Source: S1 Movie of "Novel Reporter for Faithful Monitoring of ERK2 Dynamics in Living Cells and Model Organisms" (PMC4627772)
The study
The authors build a fluorescent reporter, ERK2-LOC, to follow where the kinase ERK2 is inside living cells. One plasmid carries untagged mouse MEK1 and eGFP-tagged rat ERK2 joined by a T2A peptide, designed to produce the two proteins separately in equal amounts. They test it in cultured cells and Xenopus embryos.

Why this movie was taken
It follows the reporter in living NIH-3T3 mouse fibroblasts, transiently transfected, serum-starved for 24 h (1% FBS), then given the growth factor FGF4 (100 ng/mL). Green is eGFP-ERK2; MEK1 is not visible. Two fields of view are side by side (Field 1, Field 2), by confocal microscopy at 37°C. The paper gives one image every 2 min, with 10 min of baseline and 30 min after FGF4. The printed clock runs from 00:00 to 30:00, apparently min:s; an "FGF4" label marks treatment. It is unclear whether the clock restarts when FGF4 is added. Scale bars 100 µm.

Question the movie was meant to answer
Does the distribution of ERK2 between nucleus and cytoplasm change after FGF4, and if so, when and how?

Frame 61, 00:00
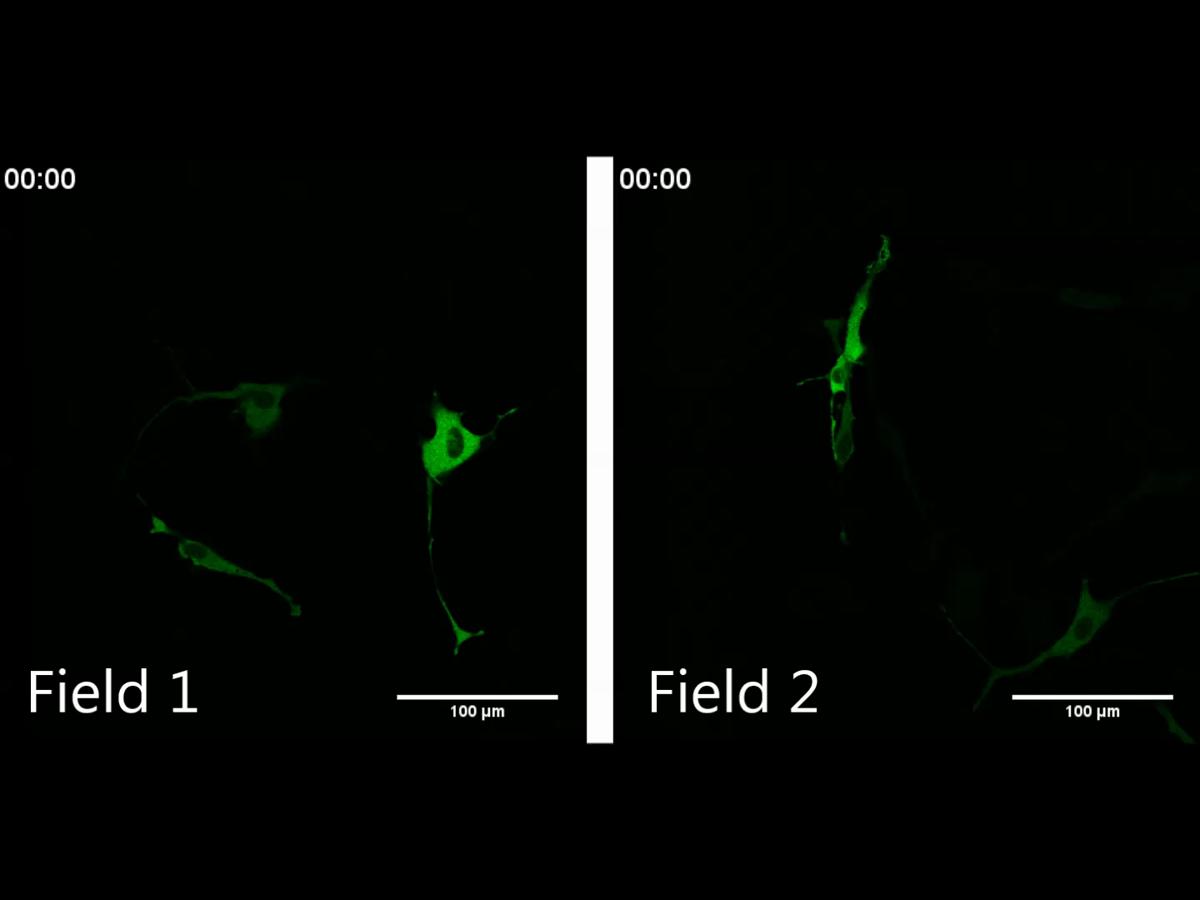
These starved fibroblasts are holding most of their ERK2 in the cytoplasm, as expected when the growth-factor pathway is quiet. In the brightest Field 1 cell, eGFP-ERK2 fills the cell body and runs out to the tips of the long processes, while the nucleus stands out as a much dimmer oval. The spindle-shaped neighbour and the lower cell in Field 2 show the same exclusion, although their expression is weaker, as transient transfection would produce. The nuclei are not empty, so some ERK2 is probably there or shuttling through.

From other work, MEK1 binds inactive ERK2 and, through its nuclear export signal, helps keep it cytoplasmic. ERK2 overexpressed alone outnumbers endogenous MEK and drifts into the nucleus, which is why the plasmid supplies unseen MEK1 alongside it. FGF4 should activate FGF receptors, then Ras, Raf and MEK. MEK phosphorylates ERK2, which loosens their binding and lets ERK2 pass through nuclear pores to reach targets such as transcription factors.

The experiment asks whether FGF4 shifts this balance, and whether any shift lasts. No FGF4 label is showing, so I take this as baseline. The reporter shows ERK2's location, and its phosphorylation or activity can only be inferred.

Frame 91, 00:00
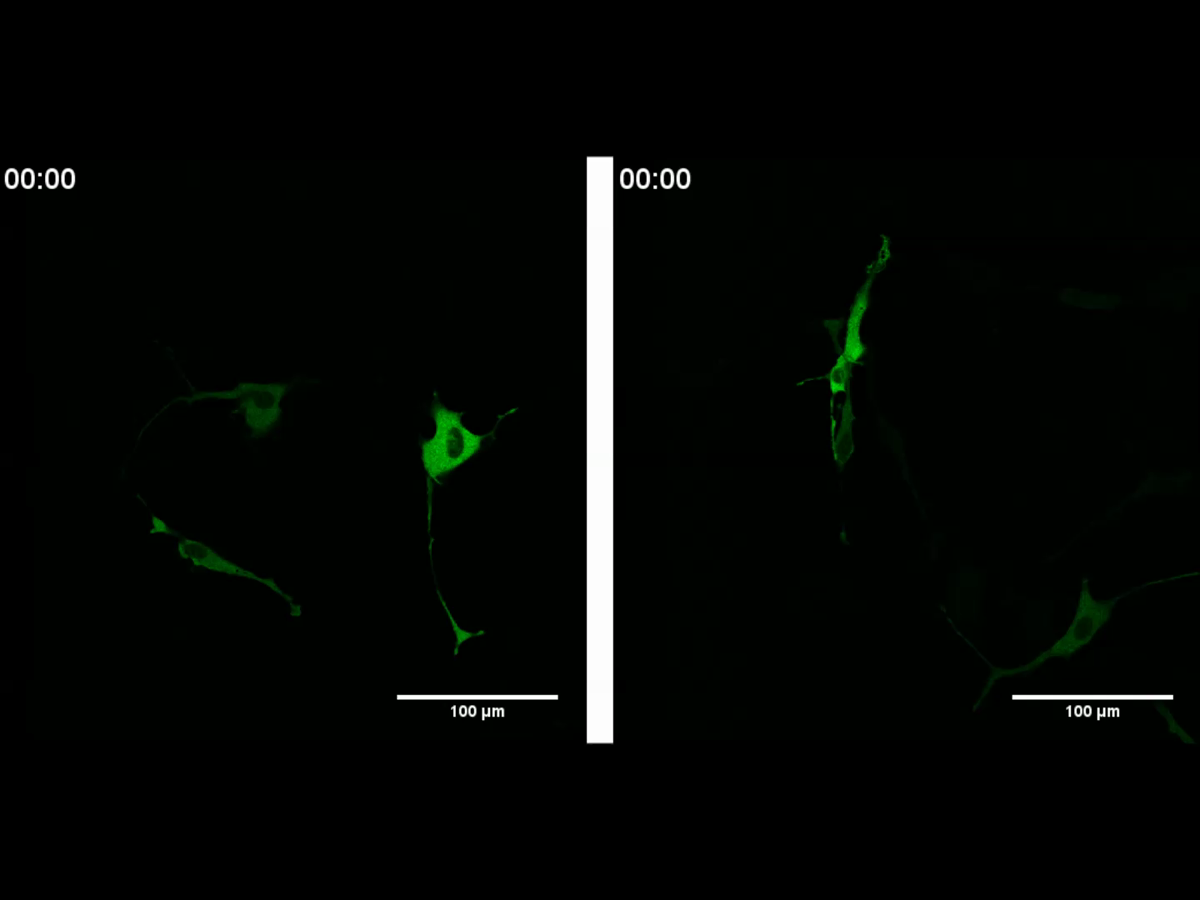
ERK2 has not moved in any of these fibroblasts: the clock still reads 00:00, and the cells match the previous frame down to their fine processes, so this is the same moment held on screen. In the brightest Field 1 cell, the nucleus is still a dim oval within ERK2-rich cytoplasm.

Because no time has passed for the cells, this frame cannot show that cytoplasmic retention is stable. A steady distribution could still hide ERK2 molecules moving in and out of the nucleus, with import and export in balance. Testing whether starvation keeps that balance steady will need later images taken before the FGF4 label appears.

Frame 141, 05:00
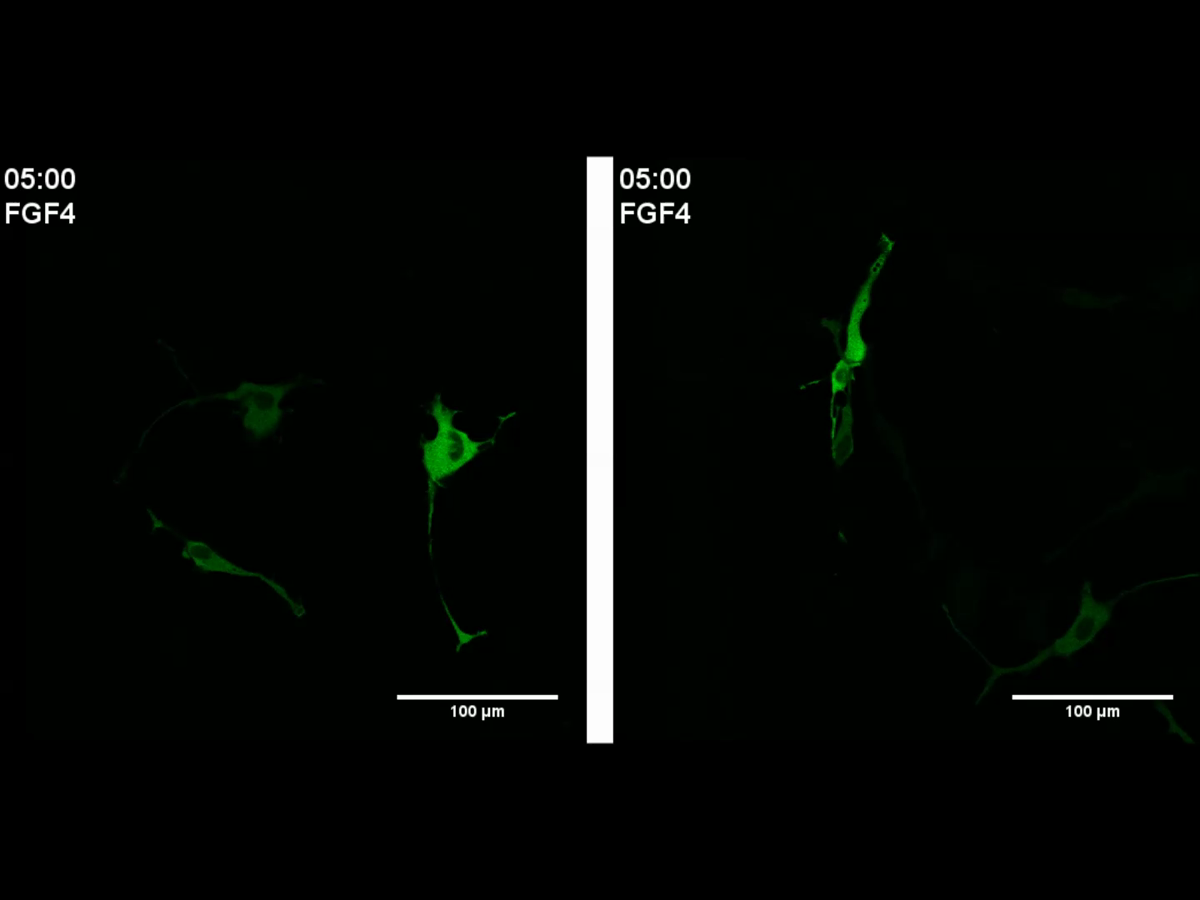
The starved fibroblasts keep ERK2 mainly in the cytoplasm throughout the baseline, so the retention seen earlier is a steady state over these minutes. The nucleus of the lower Field 2 cell holds at about 0.4 of its cytoplasmic level up to the first FGF4-labelled image, and the faint Field 1 cell's is as steady. The brightest Field 1 cell's nuclear outline softens and sharpens between images without a lasting rise, so small shifts in focus or cell thickness are more likely than ERK2 entry.

The cells are still active: the bright cell reshapes its edge, deepening a rounded notch beside the cell body, and the spindle cell steadily loses signal from its upper extension and the flared tip there, about 70% of it by 05:00. This is probably ordinary actin-driven withdrawal, and it began before FGF4.

The unchanged pattern at 05:00 says little about the response, because receptor signalling and nuclear import need time. The clock does not restart at treatment; its five one-minute steps would match the stated 10 min baseline if each were really 2 min, so timing remains uncertain.

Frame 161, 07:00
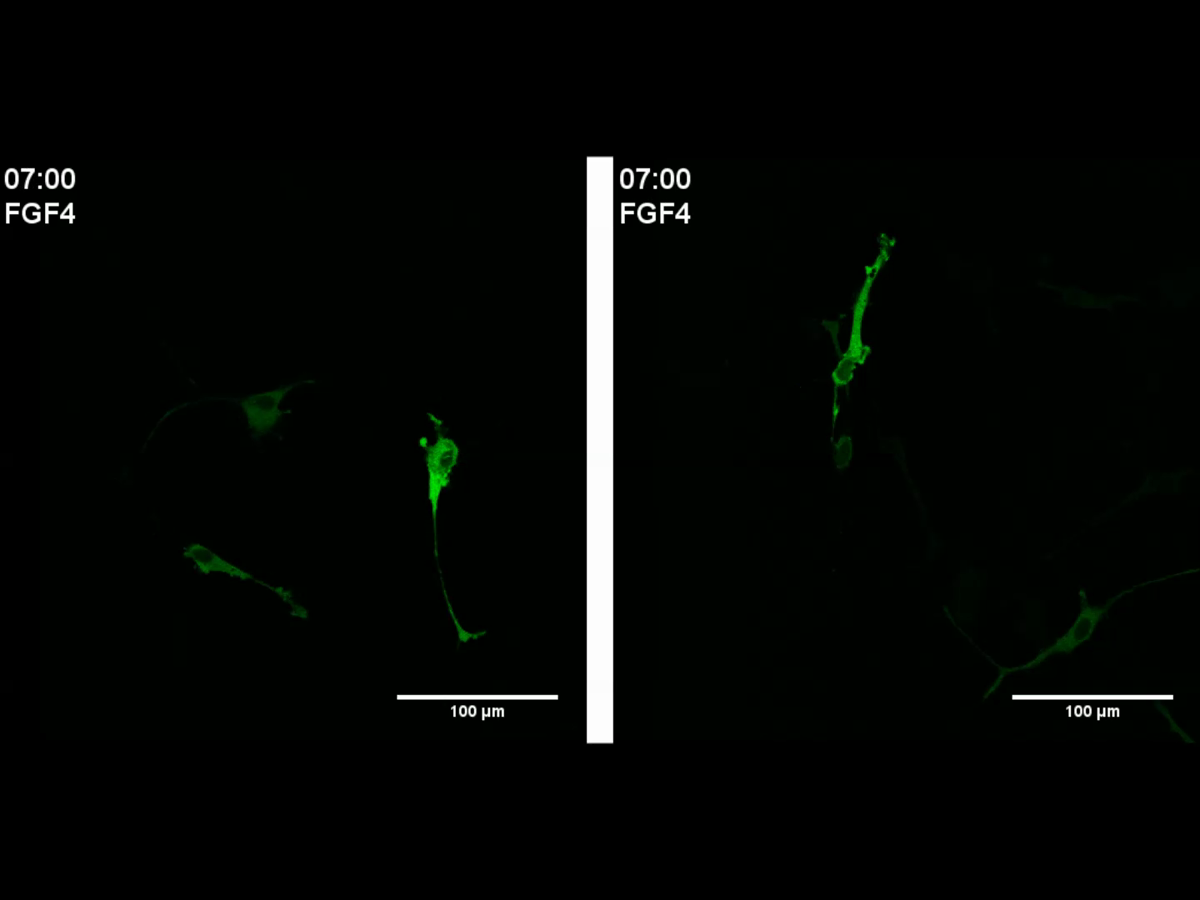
The fibroblasts look abruptly narrower soon after FGF4, before ERK2 clearly enters the nucleus. Thin processes already fade at 06:00; by 07:00 the brightest Field 1 cell's outline is about 40% smaller than at 05:00, with no visible side process and small ERK2-rich protrusions. The faint Field 1 cell narrows by about a third, and the spindle cell and both main Field 2 cells by about a sixth, with ragged edges.

Every cell in both fields narrows in the same image, and their finest processes vanish together. A confocal plane lifted off the substrate, perhaps when medium was added, would do this and reveal folds above, so retraction is not established. The new protrusions and ragged edges fit real ruffling better: in other fibroblasts, growth factors drive ruffles within minutes through actin, Rac and PI3K, without new gene expression, and a cytoplasmic reporter would simply fill them. Probably both contribute.

Nuclei remain dimmer than the surrounding cytoplasm, at 0.4 to 0.5 of its level, close to baseline. If signalling has begun, net ERK2 import is not yet evident.

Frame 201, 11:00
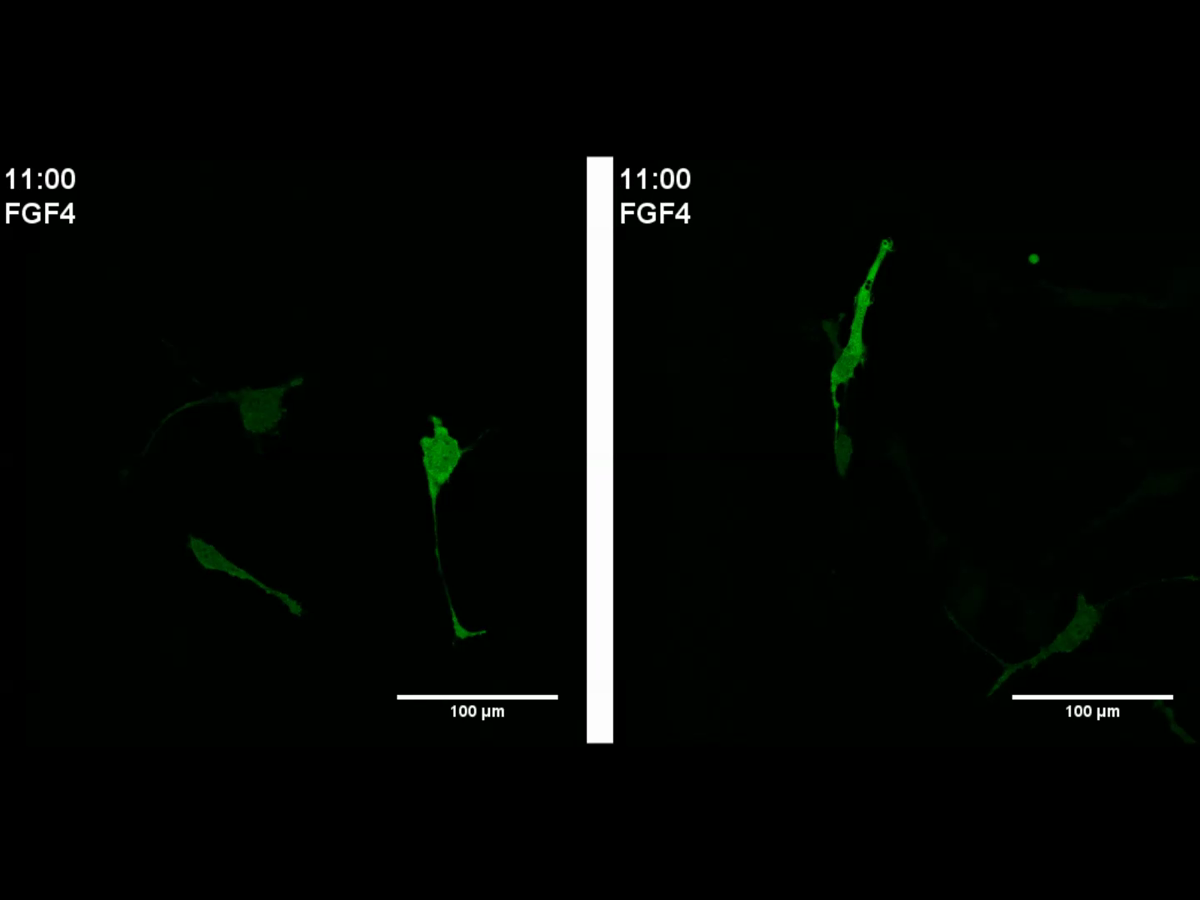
The fibroblasts now let ERK2 into their nuclei, ending the cytoplasmic retention of the starved state. Nuclei are still dim at 08:00, with only the faint Field 1 cell starting to fill. By 09:00 the faint and spindle Field 1 nuclei hold nearly as much signal as their cytoplasm, about 0.9 of it. The brightest Field 1 cell and the lower Field 2 cell even out by 10:00, while the upper Field 2 nucleus only reaches about 0.8. ERK2 has roughly evened out between compartments without clearly concentrating in the nucleus.

Nuclear signal nearly doubles while cytoplasmic signal falls by about 15 to 20% in these cells, as expected if ERK2 moves from one compartment to the other. FGF4 signalling probably made MEK phosphorylate ERK2 and release it, so import outpaced export. The main change comes about four clock steps after the label, fast enough for movement of existing protein rather than new synthesis.

The bright cell's side process faintly reappears from 10:00, so its loss at 07:00 was probably partly a focus effect. A plane missing the nucleus could also erase contrast, but opposite changes in the two compartments, across both fields, favour entry.

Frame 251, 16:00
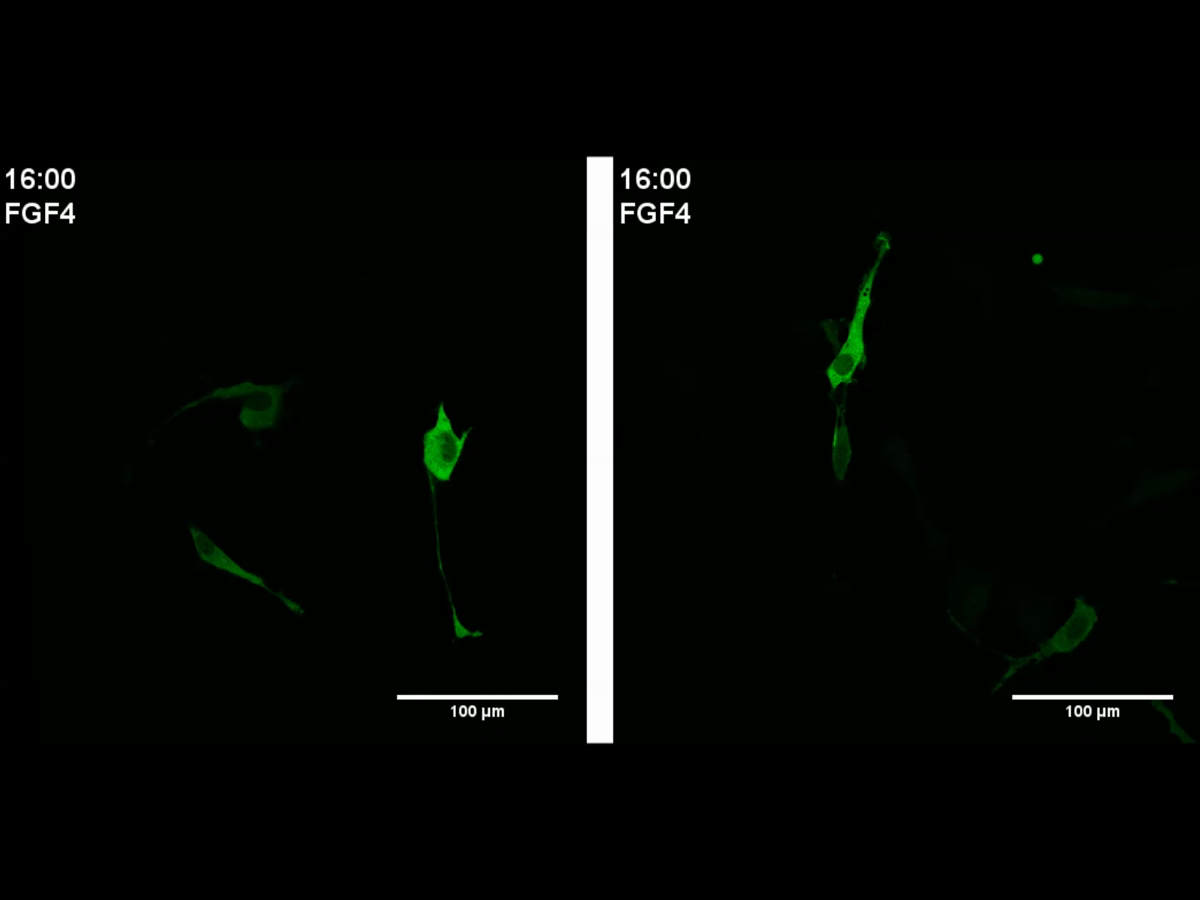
The fibroblasts are returning ERK2 to the cytoplasm although FGF4 was added only minutes earlier and no washout is indicated, so the nuclear entry was a transient pulse. The faint and spindle Field 1 nuclei already dim at 12:00, to about 0.8 of their cytoplasm. The brightest Field 1 and upper Field 2 nuclei follow by 13:00, but the lower Field 2 nucleus, the fullest of all and level with or slightly above its cytoplasm, only begins at 14:00. By 16:00 all five show a distinct dim nucleus at about half the cytoplasmic level or below, and cytoplasmic signal has recovered.

Export now probably exceeds import: phosphatases would dephosphorylate ERK2, letting MEK1 rebind and carry it out. In other cells, negative feedback on Ras–Raf signalling also limits ERK activation; which step acts here is not visible. Other NIH-3T3 cells carrying ERK2-GFP without added MEK1 reached a stable nuclear plateau by 15 min in FGF4 (PMC2585810), so the extra MEK1 might shorten the stay here.

Photobleaching would not darken nuclei while cytoplasm brightens. The ragged edges of the bright and spindle cells also smooth, perhaps as ruffling subsides.

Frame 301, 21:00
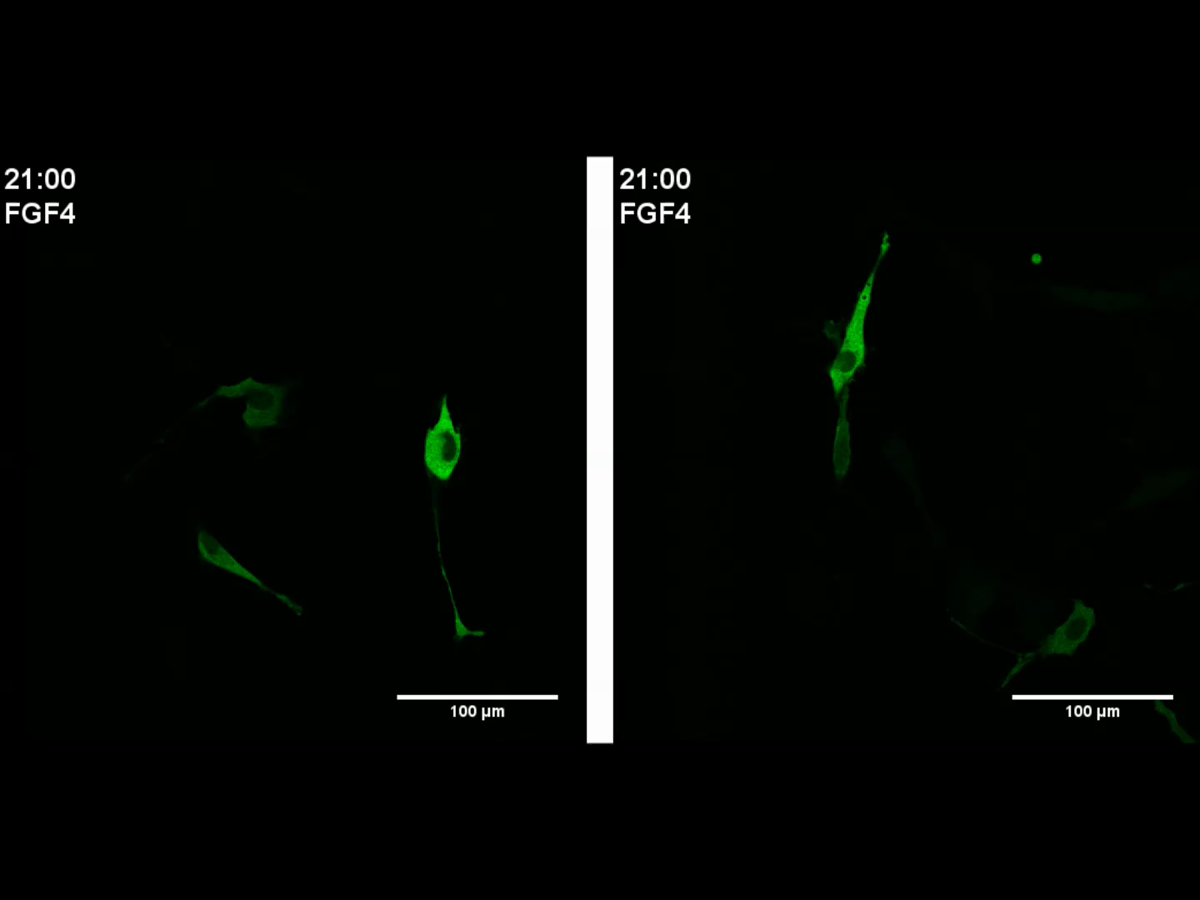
The fibroblasts finish clearing ERK2 from their nuclei and hold it in the cytoplasm again, with FGF4 presumably still present. The lower Field 2 cell, last to start, falls from about half the cytoplasmic level at 16:00 to its starved level by 18:00. The brightest Field 1 nucleus darkens by a similar amount to a sharp oval by about 19:00 and stays so. The spindle and upper Field 2 nuclei dim only a little more, and the faint Field 1 cell's was already back. No second entry appears.

The cells seem to have adapted to the ligand. Receptor internalisation, feedback on Ras–Raf or phosphatase induction could each restore MEK1-bound, exported ERK2. Location does not report activity: in fibroblasts given PDGF, ERK left the nucleus while its activity in cytosol and nucleus adapted little, which a model explained by release from nuclear substrates, without needing feedback (PMC4023404).

The bright cell also withdraws its side spike, and the spindle cell's broad end draws in slightly, so remodelling outlasts the nuclear pulse.

A 2 min step would put this image 32 min after the label, beyond the stated 30 min, with the clock still due to run to 30:00.

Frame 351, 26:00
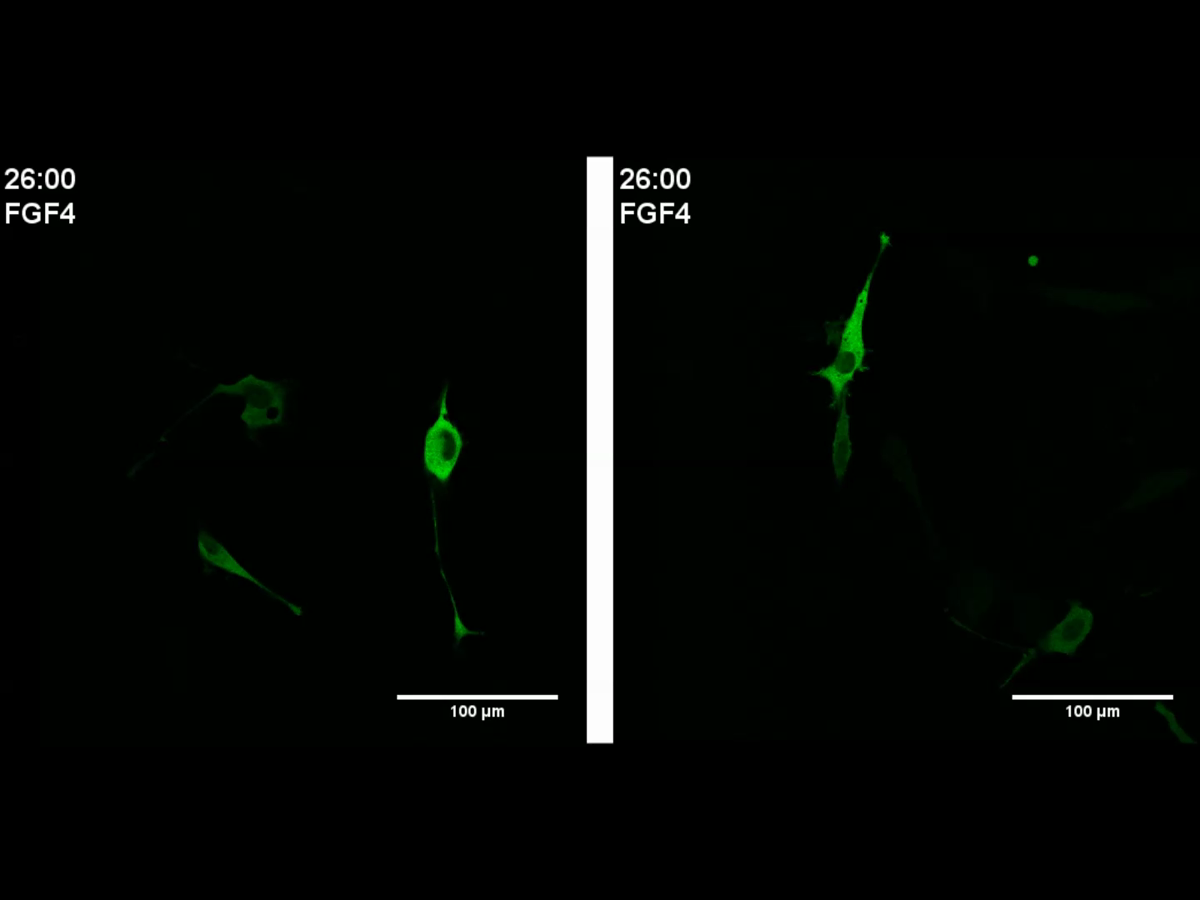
The fibroblasts keep ERK2 mainly in the cytoplasm while their edges stay active, so shape change no longer tracks ERK2's location. Nuclei in four of the five main cells stay at about 0.3 to 0.5 of the cytoplasmic level. The lower Field 2 nucleus alone drifts up, from about 0.4 to 0.5 between 21:00 and 26:00, roughly a fifth of its earlier rise. That is too little to call a second pulse, though slight renewed import is possible.

The upper Field 2 cell pushes out a thin protrusion beside its nucleus at 23:00, close to where a spike stood before FGF4; it thickens by 24:00 into a pointed, ERK2-filled extension that persists. Local actin assembly is the likely driver, though fibroblasts also do this unprompted. Meanwhile the bright Field 1 cell narrows its upper process to a thin stalk.

The faint Field 1 cell appears to swallow fluid. A thin fold stands off its edge at 24:00, a rim encloses an ERK2-poor space at that edge by 25:00, and by 26:00 a sharp ERK2-free circle about 7 µm wide lies inside, beside the nucleus. This sequence fits a ruffle closing into a macropinosome, as seen in other growth-factor-treated mouse fibroblasts (PMC4689489), though this one is unusually large.

